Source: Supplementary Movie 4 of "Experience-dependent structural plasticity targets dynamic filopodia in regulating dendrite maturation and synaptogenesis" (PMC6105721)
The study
The authors image ventral lateral neurons (LNvs), projection neurons of the Drosophila larval visual circuit, in intact brain explants. They ask how movements of dendrite branches relate to larval age, synapse formation, dendrite growth and light experience.

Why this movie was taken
It is one of a set of recordings at different larval ages, here 96 h after egg laying (AEL), 3rd instar, with larvae raised in 12 h light:12 h dark (label "LD, 96hr AEL"). One LNv is labelled by FLP-out with the membrane marker CD8:GFP, displayed in red; soma and dendrites are in view. White spheres are manually marked and tracked branch tips; thin coloured lines are their tracks, coloured by time (colour bar, blue early to red late). Single panel: two-photon maximum intensity projections, ten images at 1 min per frame, played twice. The clock reads 0:00:00 to 0:00:09, but its last digits count minutes. Scale bar 5 µm.

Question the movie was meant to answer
Over about ten minutes at this age, which branch tips move and which do not, how far and in which direction, and do any branches appear or disappear?

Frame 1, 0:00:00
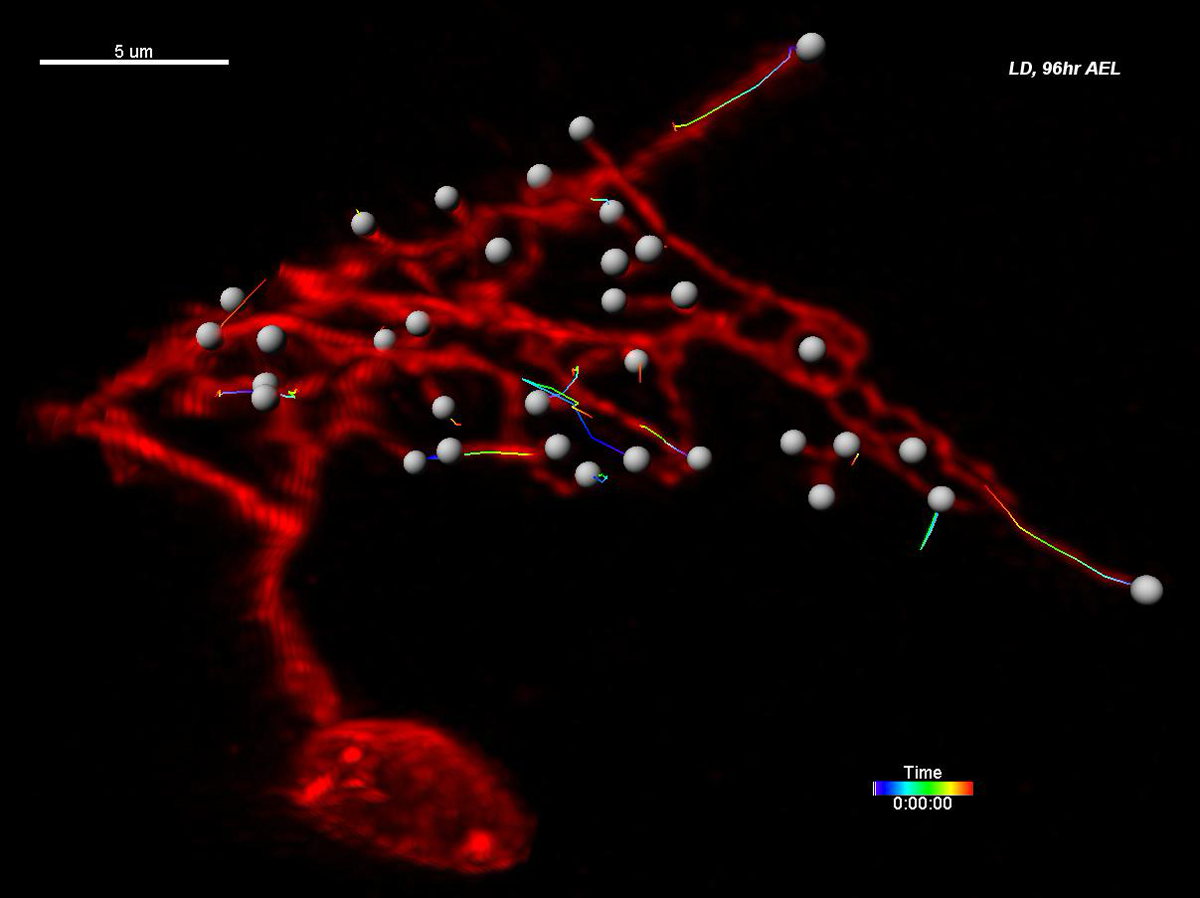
This LNv is a projection neuron of the larval visual circuit. Its dendrite collects input from photoreceptor axons in the larval optic neuropil, and in other work LNvs are also known as clock neurons. CD8:GFP outlines its membrane: a single neurite leaves the soma, splits, and feeds an arbor of thick shafts bearing fine, short terminal branches. The bright spots inside the soma are probably marker in secretory or endosomal membranes. In developing neurons generally, terminal branches extend and retract by actin assembly and disassembly, sampling partners; contacts that become synapses tend to stabilise them. The recording asks how much of that exploration remains in a late, 3rd-instar arbor.

The neuron already has an elaborate arbor, with just over thirty marked tips, most on short twigs close to the shafts. This first image cannot itself show motion, but the drawn tracks cover the whole recording. Most tips have little or no visible track, suggesting that they largely hold position, as expected if many branches have settled. A minority travel. The two longest outlying branches have tracks running from early at the tip to late nearer the arbor, forecasting retractions of roughly 4–5 µm. Shorter paths lie among the inner twigs. The coming frames must confirm these in the membrane signal.

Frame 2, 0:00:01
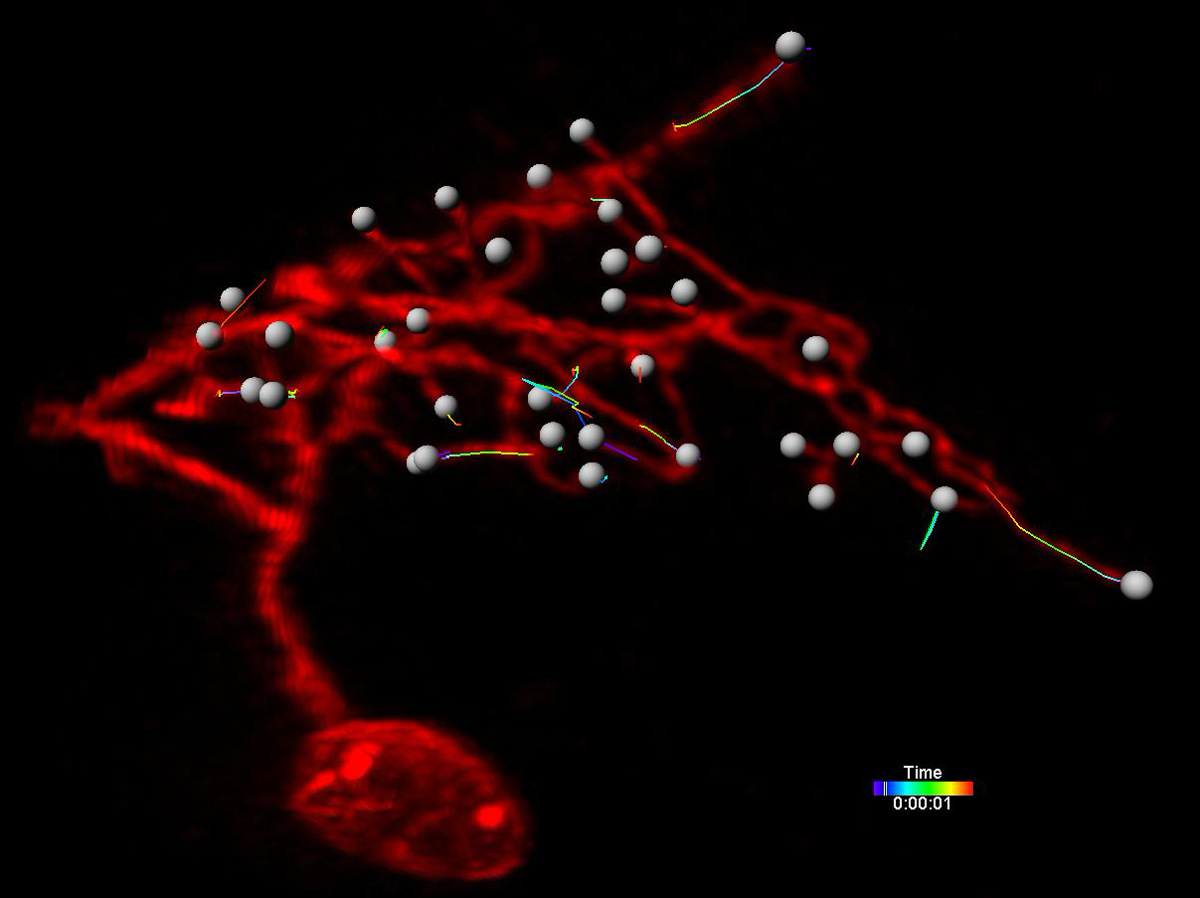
Over the first minute, this LNv remodels only a few terminal branches while its shafts and most tips hold position, consistent with a largely settled arbor that keeps some local exploration. The two long outlying branches begin to shorten, by about 0.5 µm toward the soma-side arbor at the upper one and 0.3 µm at the other; the smaller shift is close to the general jitter.

The fastest change is growth. An inner twig, rooted in the lower loop of the arbor, sends its tip about 1.3 µm inward, and new membrane fills the stretch behind it that was dark a minute ago. One lower twig, rooted farther from the soma, also lengthens, by about 0.6 µm toward a stationary neighbouring tip. The two nearly meet in projection, which does not show contact. Extension beside retraction suggests that each tip's actin balance is set locally rather than by a cell-wide signal.

All 34 marked tips persist. The soma's bright puncta shift and change shape, from membrane trafficking or slight focus drift.

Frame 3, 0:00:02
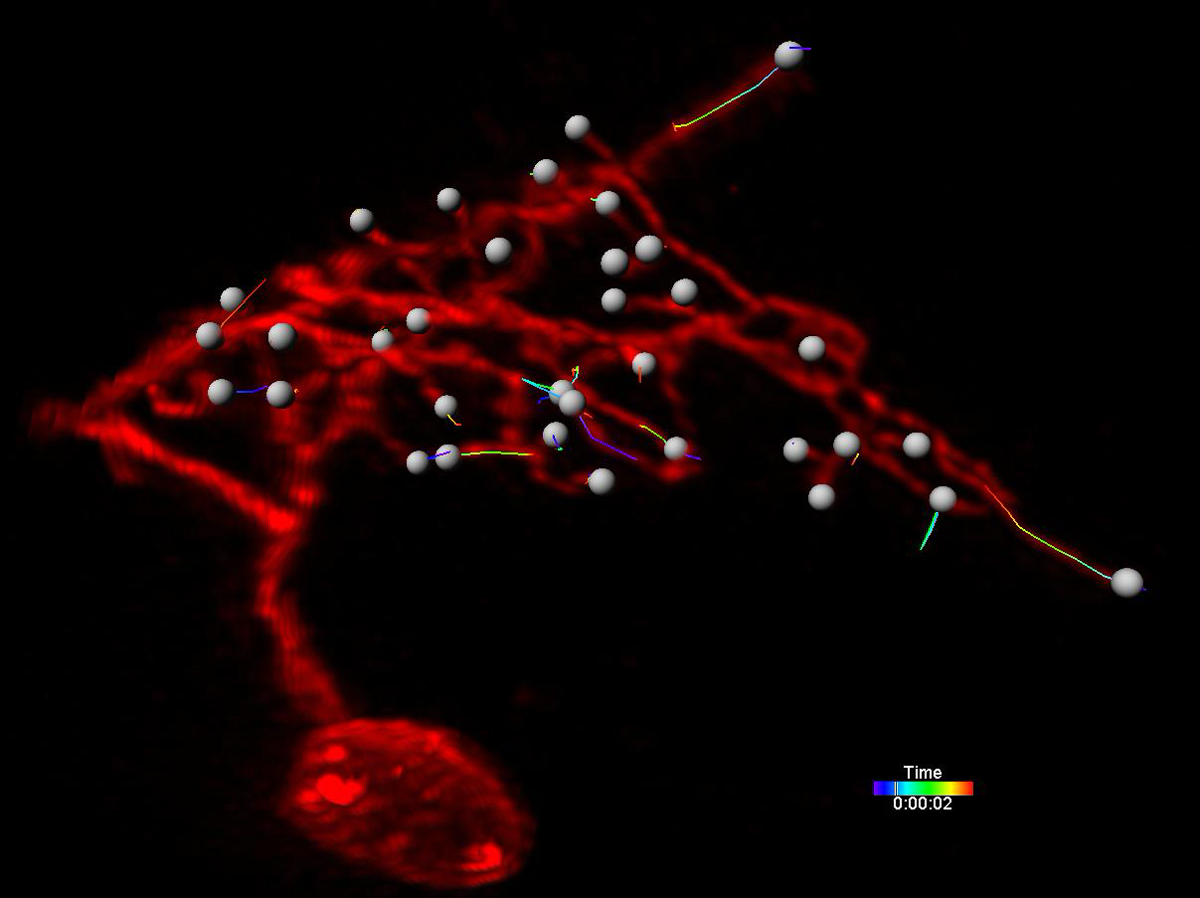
The LNv keeps exploring with the same few terminals, and one now switches direction within a minute. The lower twig that had just lengthened toward its neighbour draws back about 0.5 µm, so the near-meeting left no lasting hold. Its actin has probably shifted from net assembly to disassembly, though the pause between these states is too short to resolve at one frame per minute.

The fast inner twig keeps growing: its tip advances another 1 µm and membrane again fills in behind it. Beside it, a twig hanging from the shaft above withdraws about 0.7 µm toward that shaft, so growth and retraction run side by side within a micrometre or so. Near the soma-side shafts, another tip retreats about 0.9 µm from a nearly stationary neighbour, and the membrane that had filled the gap disappears, as in withdrawal. Both long outlying branches creep inward by only about 0.3 µm, and a twig near the inner group shortens as slowly.

All 34 marked tips persist and the thick shafts hold their layout: movement remains confined to a few terminals.

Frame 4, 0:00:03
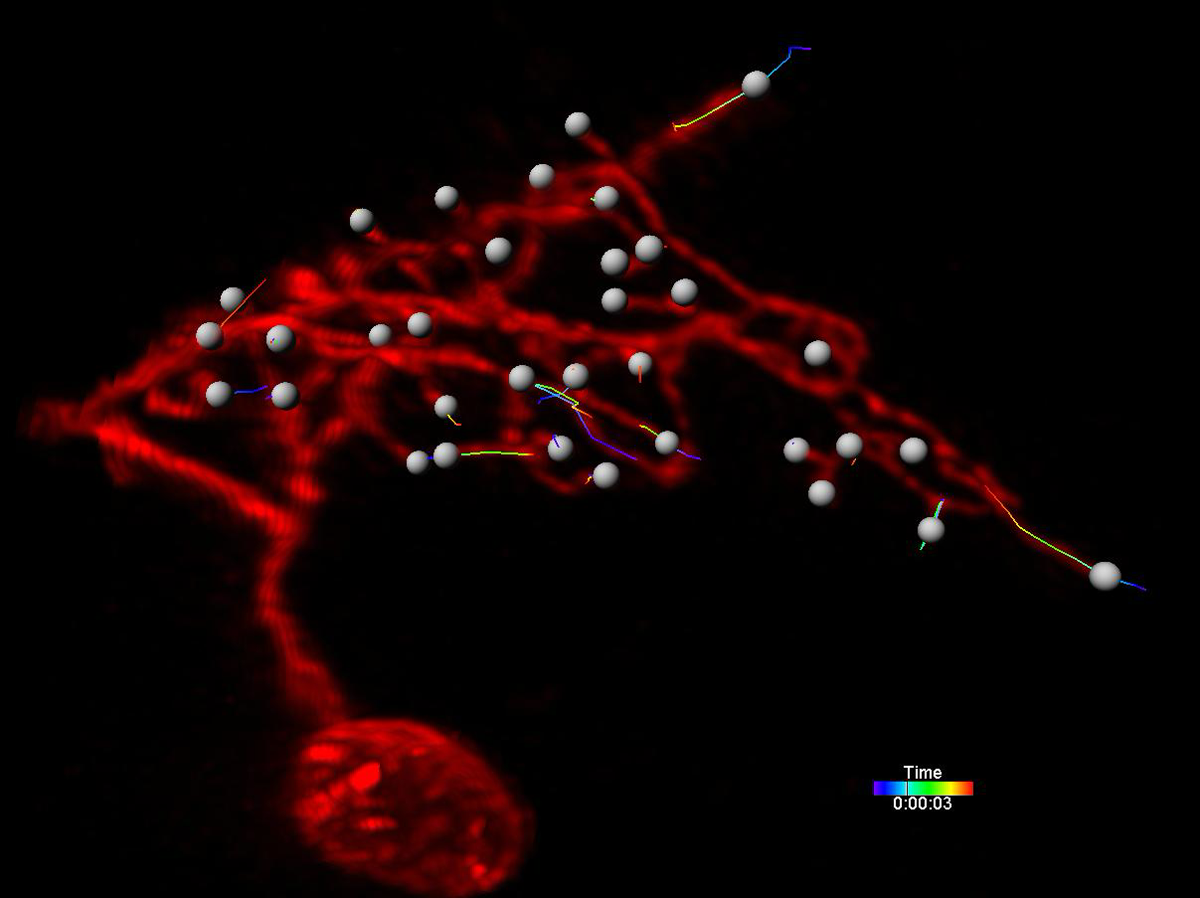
The LNv now withdraws its upper outlying branch in earnest while it pushes out a new twig elsewhere. The upper tip retreats about 1.1 µm along its own shaft, and membrane signal no longer extends beyond it. The other long branch shortens about 0.6 µm. Both have sped up since the last minute, probably because disassembly now outpaces assembly of their tip cytoskeleton.

Not far from that second branch, a twig emerges from a shaft that showed no protrusion before. Its tip stands about 0.9 µm out, and new membrane joins it to the shaft, as a filopodium would form by local actin assembly. Neighbouring terminals in opposite states again favour local control.

The fast inner twig makes its longest step, about 1.5 µm on a slightly different heading, and has now grown nearly 4 µm in three minutes. Its neighbour withdraws another 0.6 µm and reaches the shaft that bore it, leaving no clear free length. The lower twig that reversed and the soma-side tip that withdrew now pause, showing that movement comes in bursts.

The thick shafts hold.

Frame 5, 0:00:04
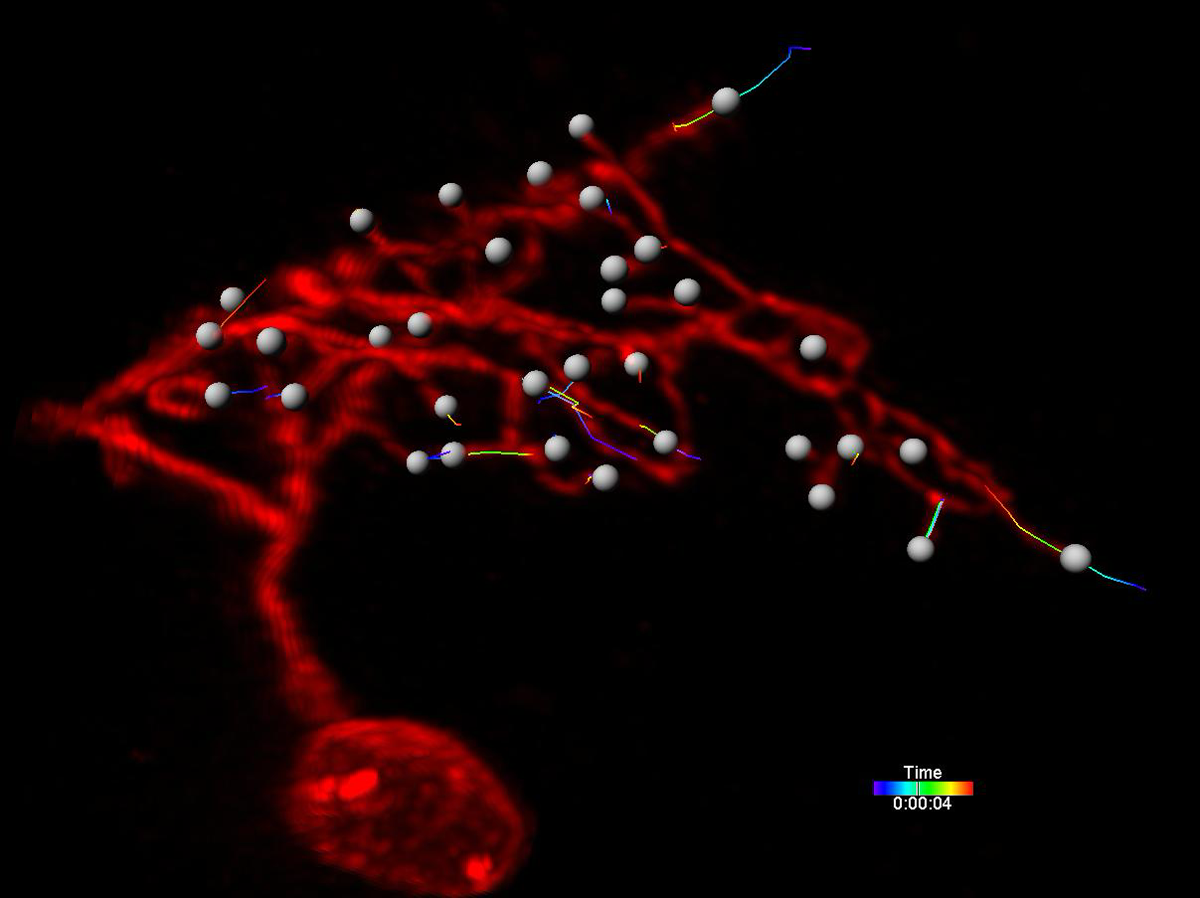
This LNv keeps withdrawing its two longest terminals while the new twig near one of them is still reaching out. The upper branch retreats another 0.9 µm, slightly slower than in the last minute, and its membrane shortens with it. The other long branch speeds up to the same rate. This looks like steady resorption of poorly anchored branches, probably by net cytoskeletal disassembly and membrane retrieval.

The new twig's tip advances a further 0.6 µm, to about 1.4 µm from its shaft, with faint membrane along its whole length, as expected of a thin filopodium.

The fast inner tip turns back by about 0.4 µm after three minutes of growth. The step is close to the jitter of quiet tips, so its outgrowth has at least stopped and withdrawal may be starting. The lower twig barely moves.

The shafts keep their layout.

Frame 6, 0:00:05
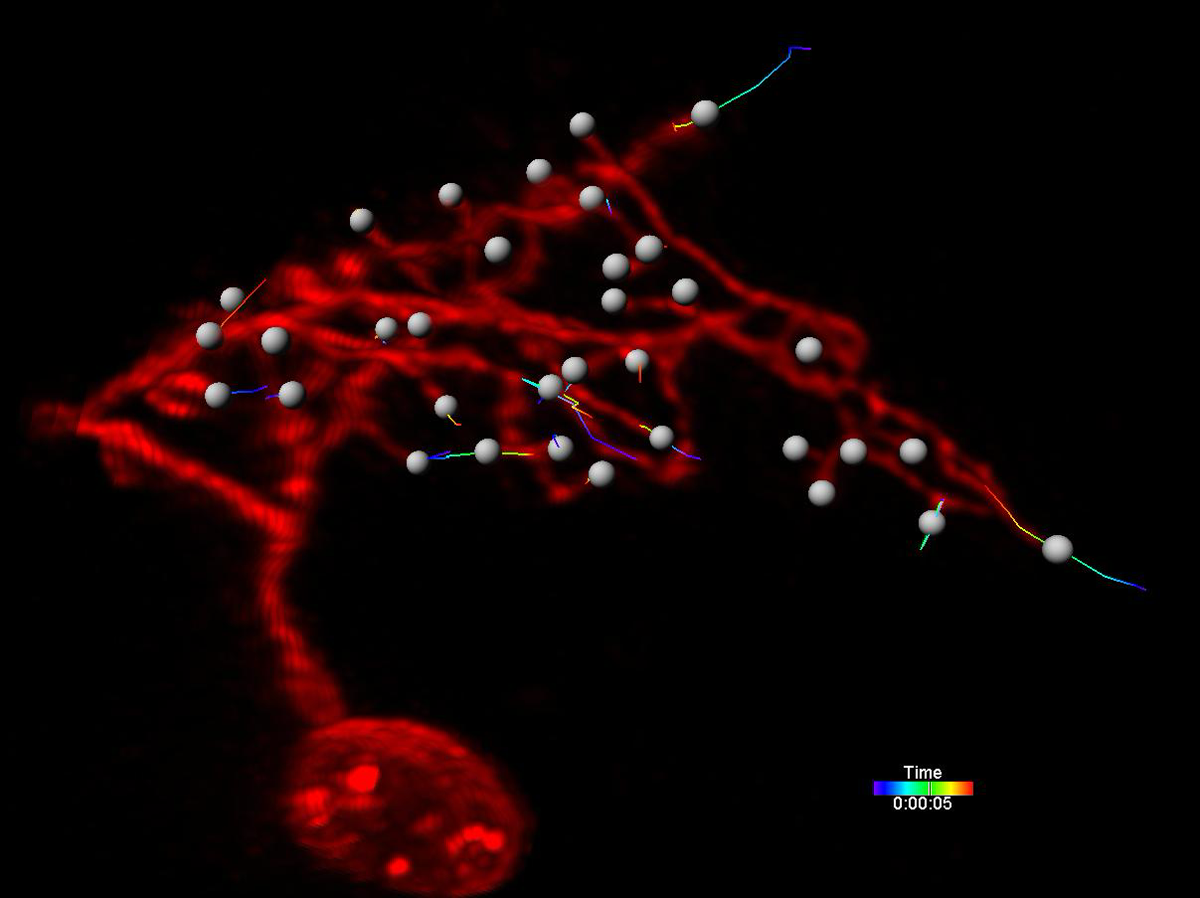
This LNv is now in net withdrawal at its active terminals, and the new twig near the second long branch has reversed. After two minutes of reaching out, its tip retreats about 0.8 µm along its own path. This fits a brief probe that found no lasting hold, though the faint membrane cannot rule out a failed contact.

The lower twig that reversed earlier resumes withdrawing after its pause, covering about 0.9 µm toward its base; the stretch it leaves goes dark, and its former neighbour is left behind. Both long outlying branches keep shortening, but at only about 0.5–0.6 µm, roughly half to two-thirds of the last minute's rate; disassembly has probably slowed.

The fast inner twig shortens another 0.4 µm in the same direction, so its switch from growth to withdrawal is more likely real than jitter.

The shafts hold. The soma's bright puncta rearrange, probably through membrane trafficking or slight focus drift, with no evident link to the branch movements.

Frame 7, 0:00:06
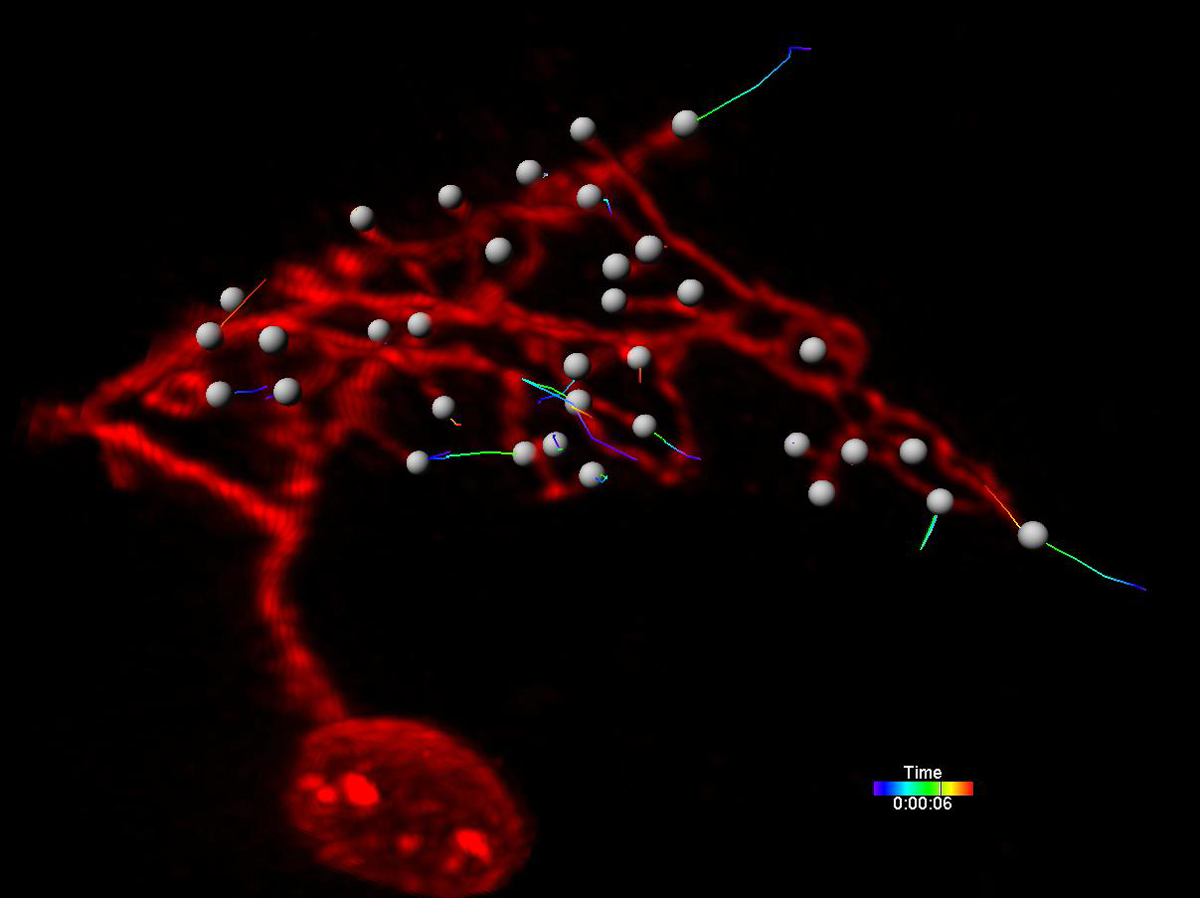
This LNv's active terminals stay in withdrawal, and the short twig near the second long branch disappears. Its tip retreats another 0.6 µm into the shaft it emerged from three minutes ago, and no membrane is left along its path, so that branch was born and lost within the recording. The lower twig withdraws about 1 µm more and its tip reaches its parent process; little or no free length remains, so it too is almost or fully resorbed.

The upper outlying branch shortens about 0.6 µm, while the other picks up slightly to about 0.75 µm. Their rates vary separately, as expected if each tip's cytoskeleton is controlled locally.

The fast inner twig doubles its rate of withdrawal to about 0.85 µm, confirming its reversal from growth. Beside it, another twig that has been shortening slowly withdraws about 0.5 µm, and its membrane shortens too.

The shafts stay stable, so most of the arbor remains settled even as individual terminals are lost.

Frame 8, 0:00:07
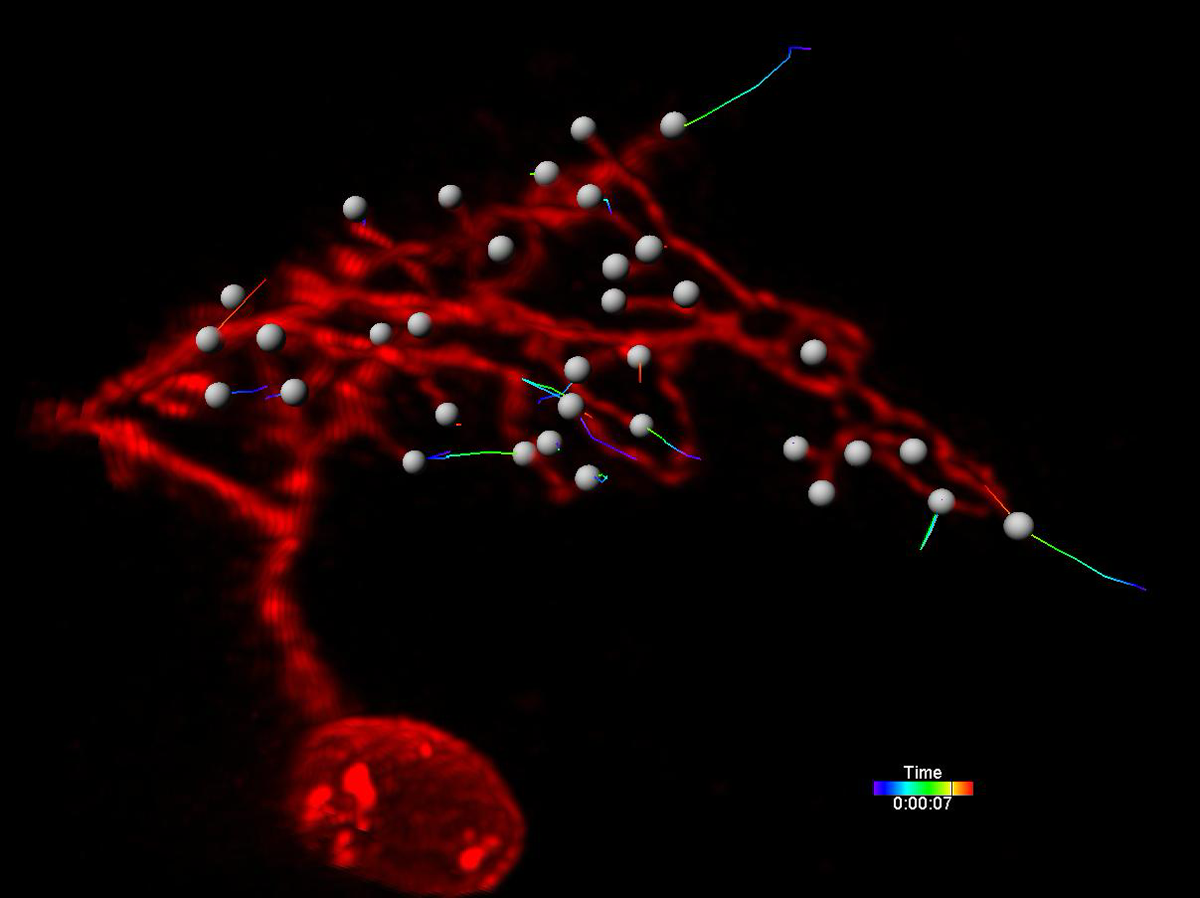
This LNv's active terminals mostly pause, and withdrawal slows where it continues, so this is the quietest minute since its long branches began retreating in earnest. The upper outlying branch shortens only about 0.3 µm and the other about 0.5 µm. Their remaining membrane is probably better anchored, or tip disassembly has slowed.

The lower twig has stopped at its parent process after two minutes of steady retreat. The shaft that bore the short twig near the second long branch stays bare. The fast inner twig withdraws only about 0.3 µm, within jitter, and the retreating twig beside it nearly stops.

One tip on the shafts leading to the upper branch shifts about 0.5 µm, but it had shifted the opposite way by about half as much in the last minute, so this looks like jitter in a crowded region rather than withdrawal.

The shafts keep their layout. The soma's puncta rearrange while most tips are calm, again with no evident link between the two.

